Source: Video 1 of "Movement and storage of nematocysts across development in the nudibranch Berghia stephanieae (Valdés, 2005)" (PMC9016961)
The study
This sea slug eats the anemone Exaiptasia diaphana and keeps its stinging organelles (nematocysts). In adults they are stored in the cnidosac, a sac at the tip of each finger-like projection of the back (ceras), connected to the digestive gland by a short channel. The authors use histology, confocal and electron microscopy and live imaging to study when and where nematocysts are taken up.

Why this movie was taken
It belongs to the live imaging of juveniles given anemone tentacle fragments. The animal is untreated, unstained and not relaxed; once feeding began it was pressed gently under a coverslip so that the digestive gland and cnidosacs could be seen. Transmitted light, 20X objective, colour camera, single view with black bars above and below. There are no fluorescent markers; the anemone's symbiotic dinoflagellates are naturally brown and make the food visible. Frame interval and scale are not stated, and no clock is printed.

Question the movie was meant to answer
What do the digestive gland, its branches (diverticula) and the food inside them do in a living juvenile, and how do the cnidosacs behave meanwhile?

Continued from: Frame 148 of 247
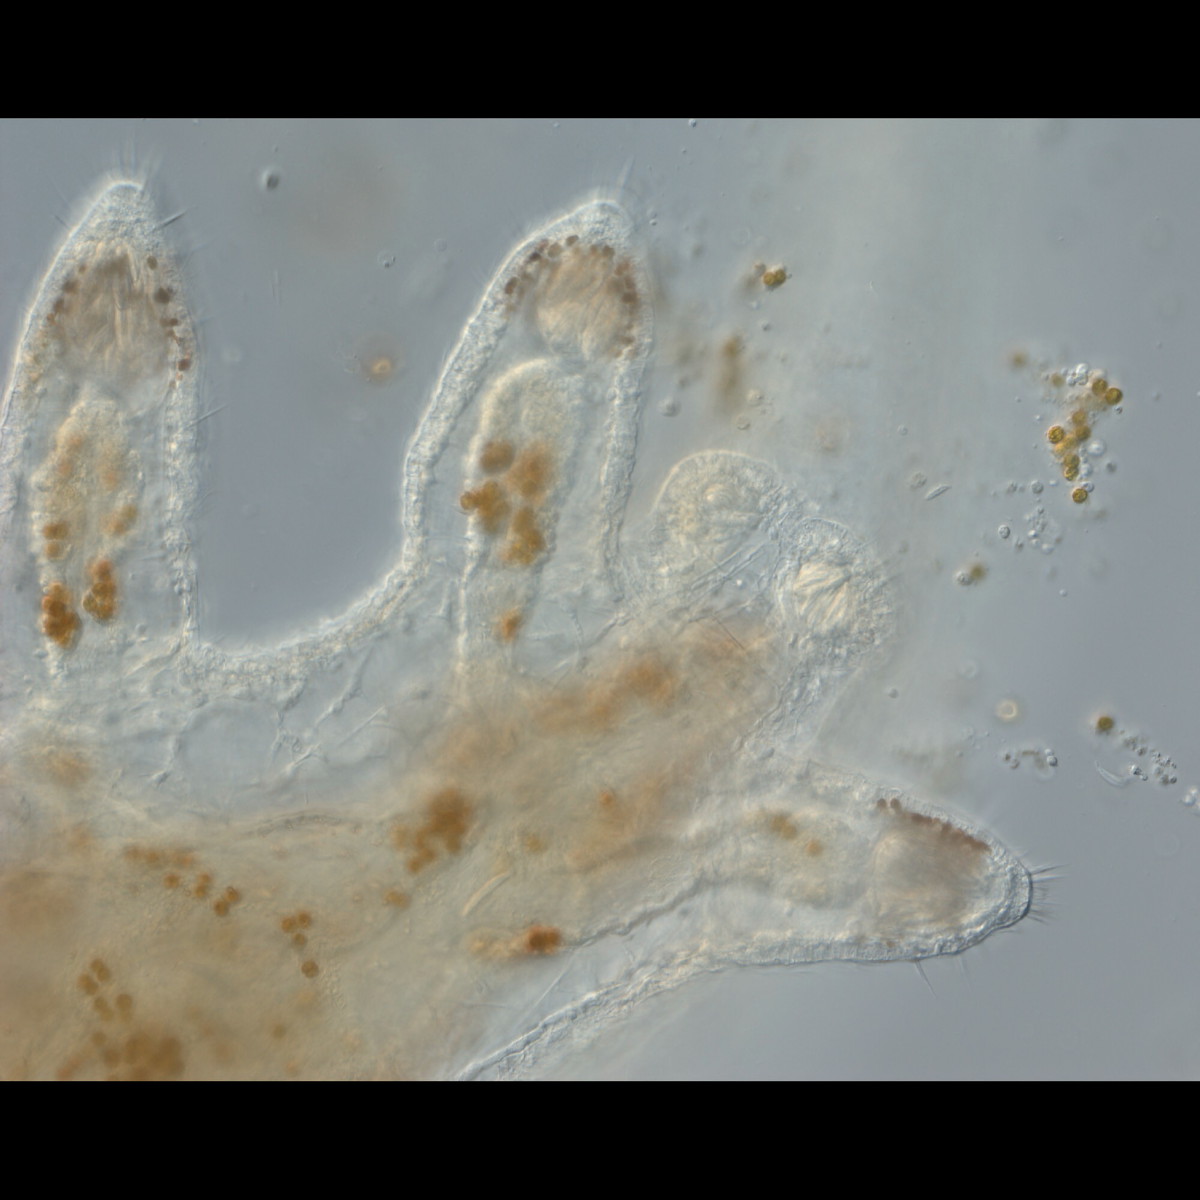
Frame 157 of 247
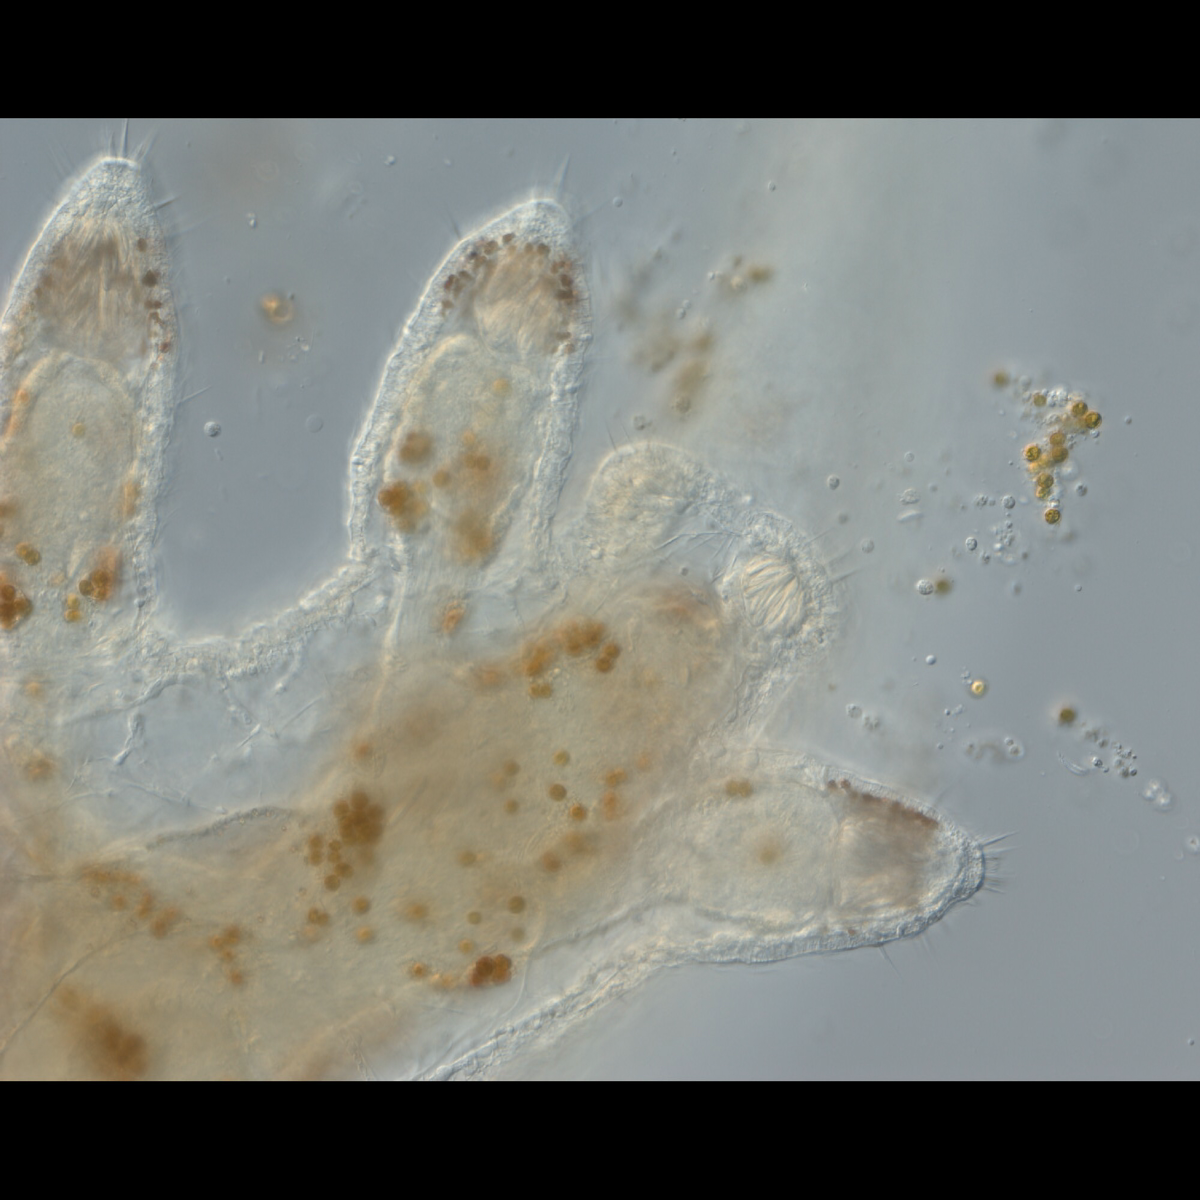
The constriction of the central gland runs inward and then relaxes, sending contents back into the cerata. The outer chamber is at its narrowest early on, and the waist and inner gland close down a few frames later, to about half their starting width, with folds in the wall. As they close, the lowest and edge diverticula swell, filling much of their cerata within about five frames, while the neighbouring one widens more gradually toward its cnidosac. The outer chamber then broadens and gains many scattered single dinoflagellates, and the inner gland starts to refill. The squeezed inner gland is therefore the likely first source, with more arriving from outside the field, though refocusing also reveals some cells.

The neighbouring neck gives the clearest view of inflow: several loose dinoflagellates climb it in a loose file, reach the base, and then mix among the larger clumps. Earlier cells moved down this neck, so it carries traffic both ways, most simply driven by pressure from wall muscle. Clumps in the edge diverticulum are again spread to its sides by the stretching wall.

The cnidosacs stay packed and do not pump, even with diverticula pressed close. Parallel rods stand out in the small rounded sac, supporting its identity as a young cnidosac, but no transfer is resolved.

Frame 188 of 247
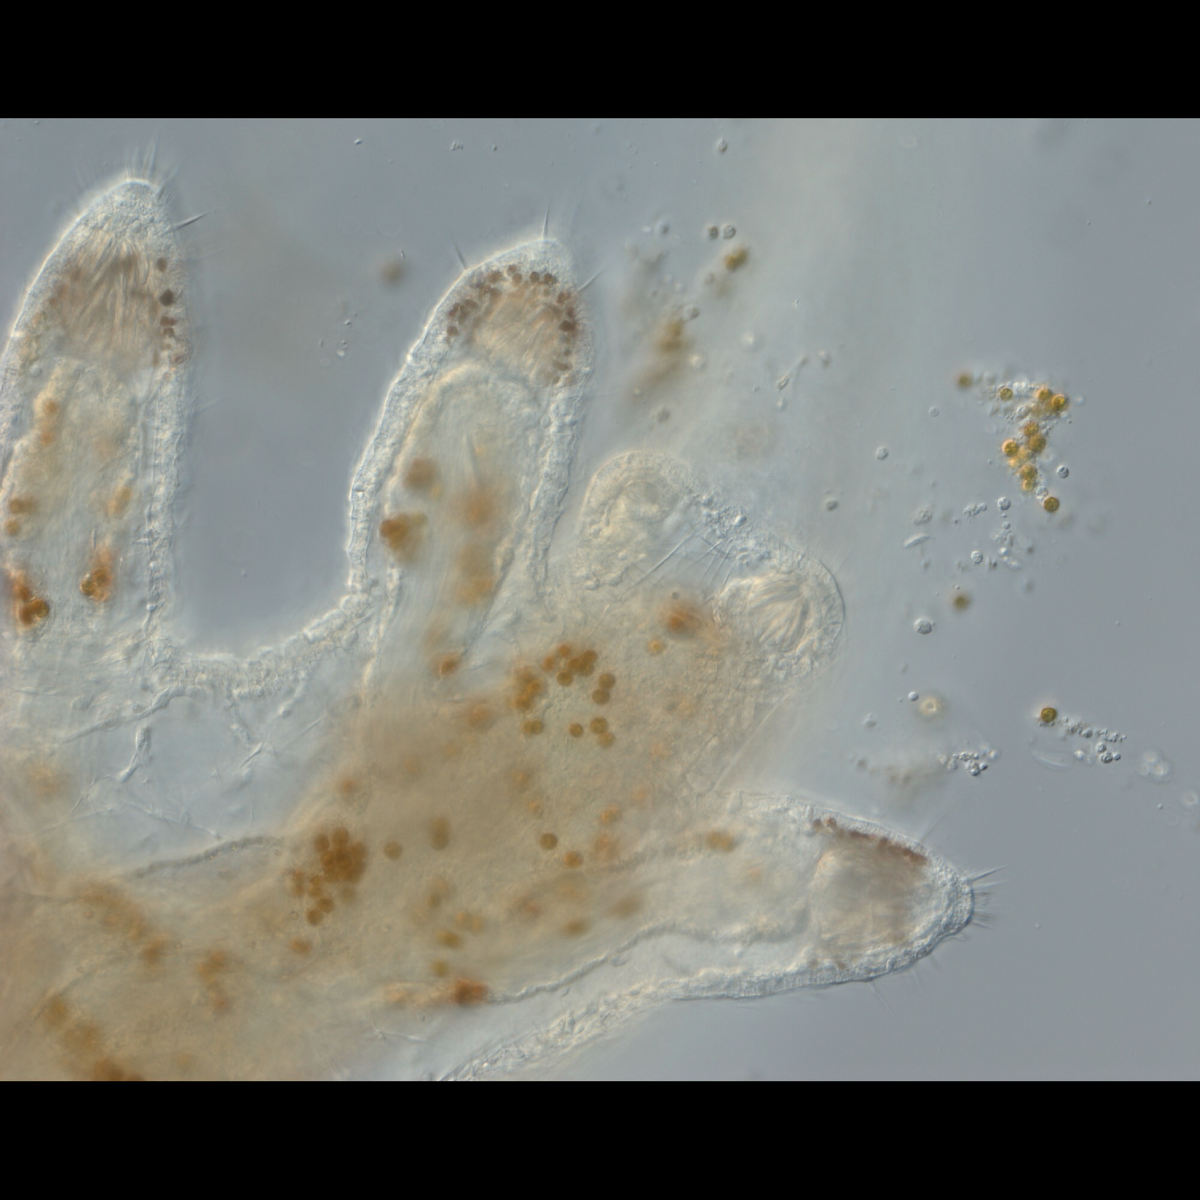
The digestive gland keeps pumping, with fuller strokes in close succession. The neighbouring diverticulum swells to its cnidosac, narrows, swells again, then shrinks over a longer phase before widening at the end. The edge branch cycles faster, filling with loose dinoflagellates and then emptying several times, and ends narrower than it began. The lowest branch narrows twice, but it is swollen again, and soon taking in loose cells, while the neighbour is still narrow. At that moment the outer chamber of the central gland reaches less than half its fullest width, opening clear body cavity; the inner gland narrows at the same time or just after. The outer chamber then refills within about four frames. Muscle in the wall probably pushes contents inward and into the lowest branch, then relaxes.

A few loose dinoflagellates show in the neighbour's lumen at both swellings and are gone once it narrows, while its wall clumps only bunch and spread. A cluster in the outer chamber's wall does the same, squeezed into a streak and then opened into a ring, so cells there are probably epithelial too.

The neighbour's neck ends as a wide funnel continuous with the central gland. The cnidosacs stay packed and do not pump; no nematocyst transfer is resolved.

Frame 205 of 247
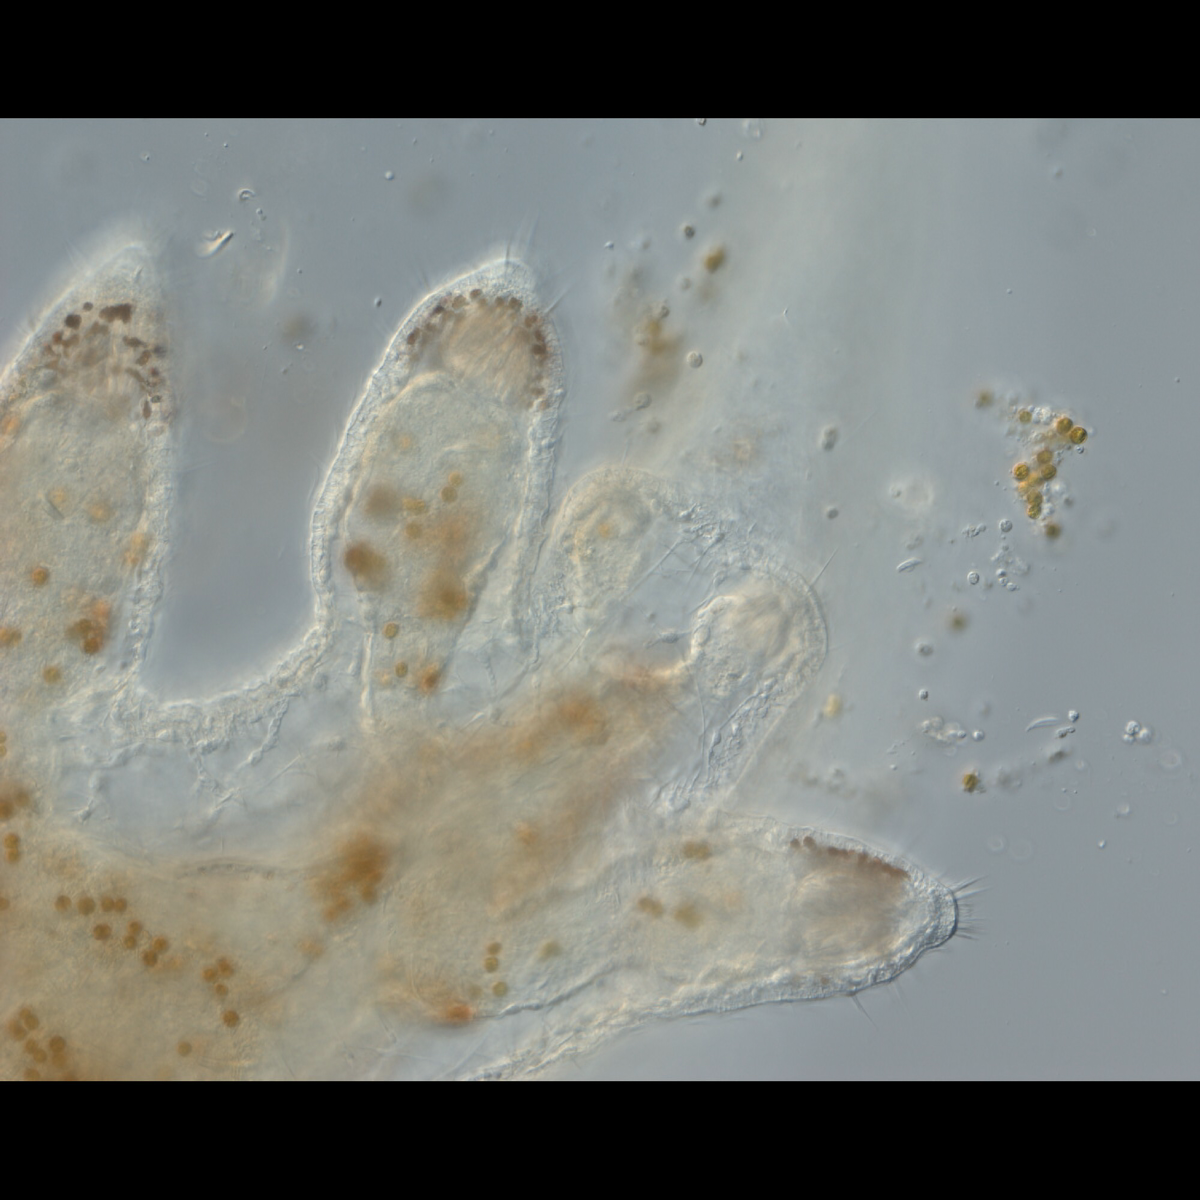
The outer chamber of the central gland contracts, partly recovers and contracts again, redistributing its contents to the cerata in sequence. The edge diverticulum starts swelling while this chamber is still broad, so its first inflow probably comes from further in. The chamber then halves in width within about four frames and clear body cavity opens beside the small rounded sac, while the edge branch keeps expanding and gains scattered dinoflagellates. The waist and inner gland narrow several frames later, as in earlier inward-running strokes. The neighbour, briefly narrower, widens more slowly.

The refill carries a rod, probably a nematocyst, up the neighbouring lumen: it rises from beside the wall clumps to just below the cnidosac, where it turns and stays. Several loose dinoflagellates follow. Short rods also appear near the base of the edge diverticulum. In the smallest ceras a brownish spot, probably one dinoflagellate, moves from the pouch into the ring-like sac at its tip, so even this tiny cnidosac may be open to the gut, although overlap in depth is possible.

The edge cnidosac's streaks give way to dark granules because focus moves toward the surface, where the probable pigment lies; this is not discharge. No nematocyst is seen entering a sac.

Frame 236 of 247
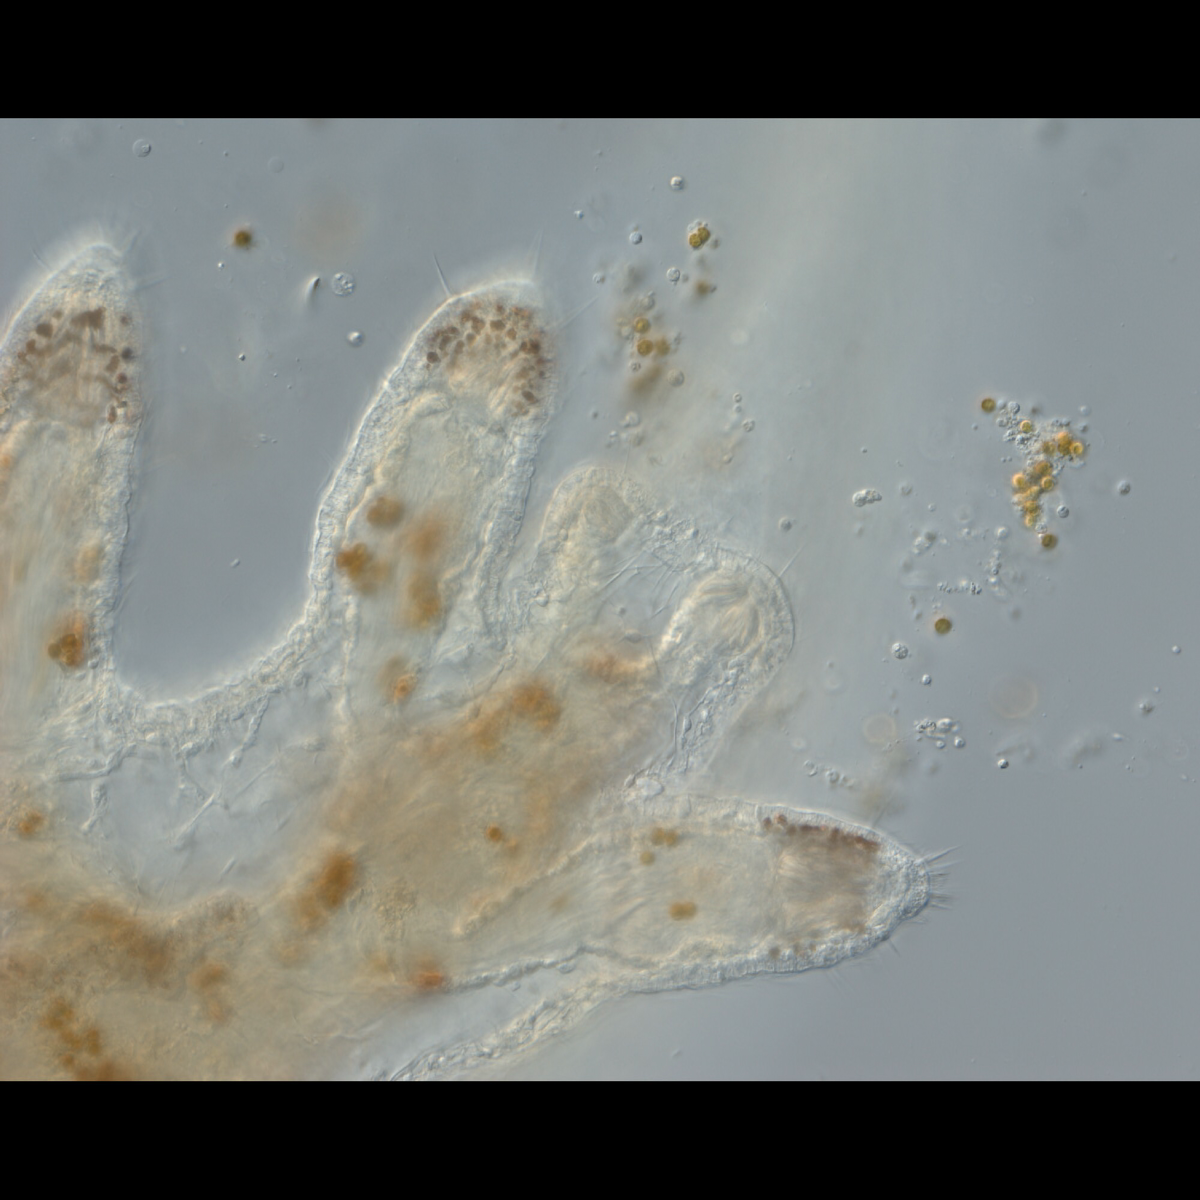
The outer chamber of the central gland refills from its tightest squeeze, then contracts again as the cerata fill and empty around it. It swells to more than three times its narrowest width, and at its fullest is crowded with scattered single dinoflagellates. The edge diverticulum collapses midway and loses its loose dinoflagellates, so the cerata probably contribute, along with gland further in.

The neighbour empties twice. Loose dinoflagellates first stream in among its wall clumps, then look smeared lengthwise as the branch narrows, probably by rapid outflow. It refills, shrinks more sharply with its wall clumps bunched, and begins to widen again. The lowest likewise gains cells near its base, pulls back from its cnidosac, refills and retracts again. As the outer chamber narrows at the end, the cerata re-expand and clear body cavity reopens.

The swollen gland presses up against the young cnidosac, and single dinoflagellates twice move up to its base and back out. Whether they enter its neck or only pass beneath it is unclear. The sac keeps its radiating bundle throughout, so this is displacement, not discharge. The spot in the smallest ceras's sac is lost from view early on as focus changes. No cnidosac pumps and no nematocyst transfer is resolved.

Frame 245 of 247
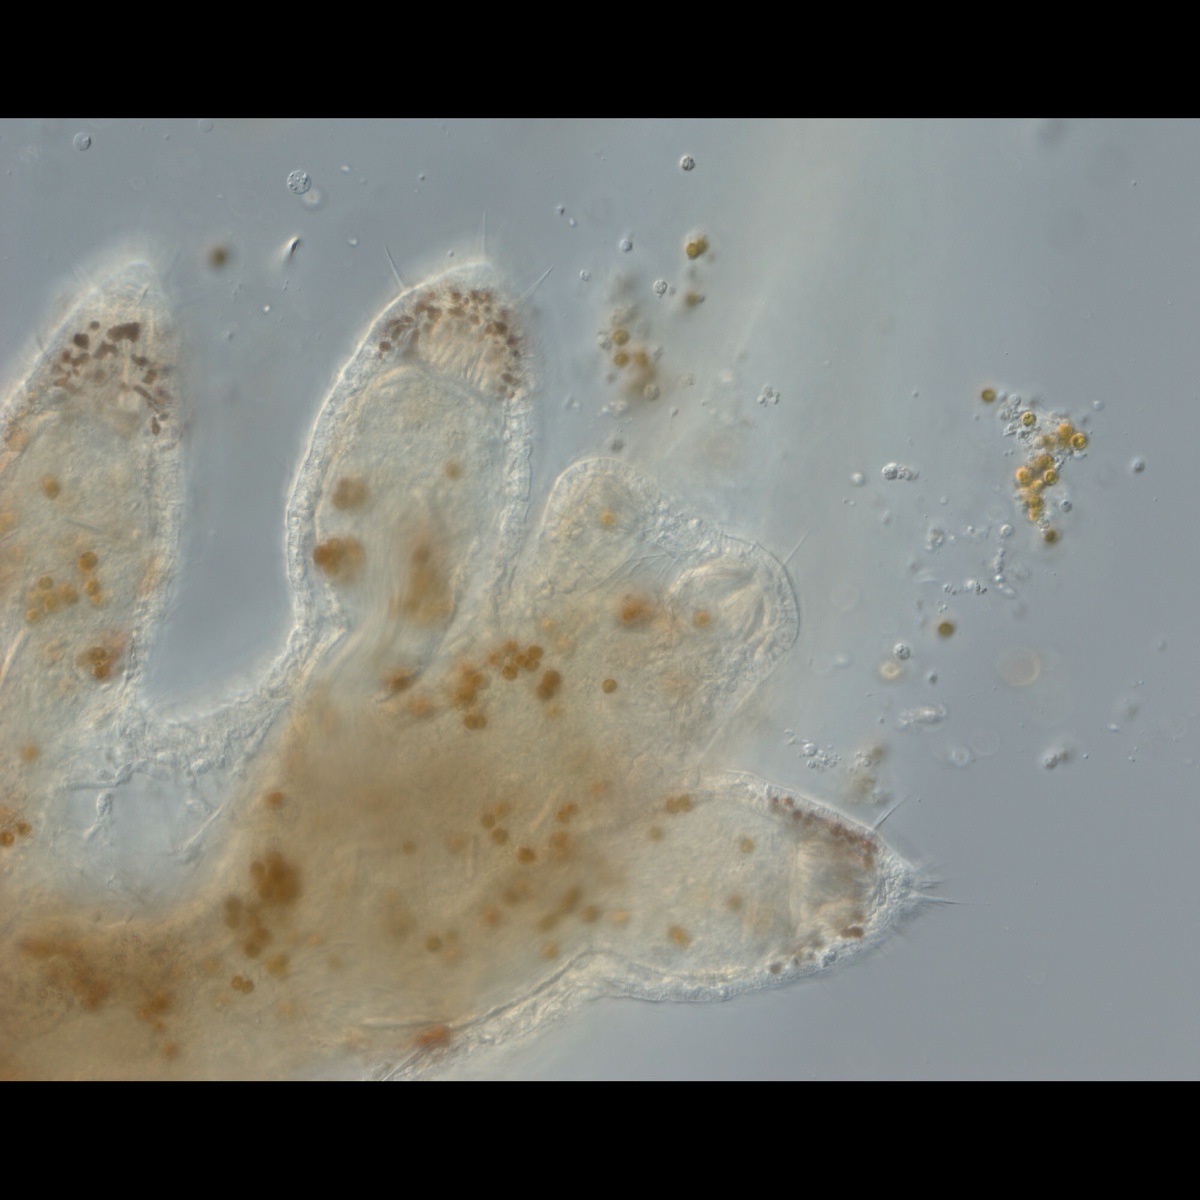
The digestive gland moves into a shared filling phase, with the outer central chamber swelling steadily until it takes up most of the clear body cavity beneath the cerata. The neighbouring diverticulum fills quickly to the epidermis, pulls back while this chamber keeps growing, then distends again by the end. The edge and lowest branches also finish full, so supply probably comes from gland further in as the wall relaxes. Scattered single dinoflagellates multiply in the outer chamber and edge diverticulum, where a dark rod, probably a nematocyst, also lies in the lumen. Curved streaks at the neighbour's neck could be rapid inflow or wall folds.

A dinoflagellate now appears to enter the young cnidosac. After waiting beside the neck while the gland swells, it moves about two cell diameters in two frames into the clear space behind the nematocyst bundle, inside the sac's outline. In the smallest ceras a single dinoflagellate likewise rises from the pouch to the base of the streaked cap at its tip, which favours a small cnidosac joined to an open gut branch. Overlap in depth remains possible for both, but filling of the gland seems able to push whole cells through these entrances. The bundles stay in place and no nematocyst transfer is resolved.

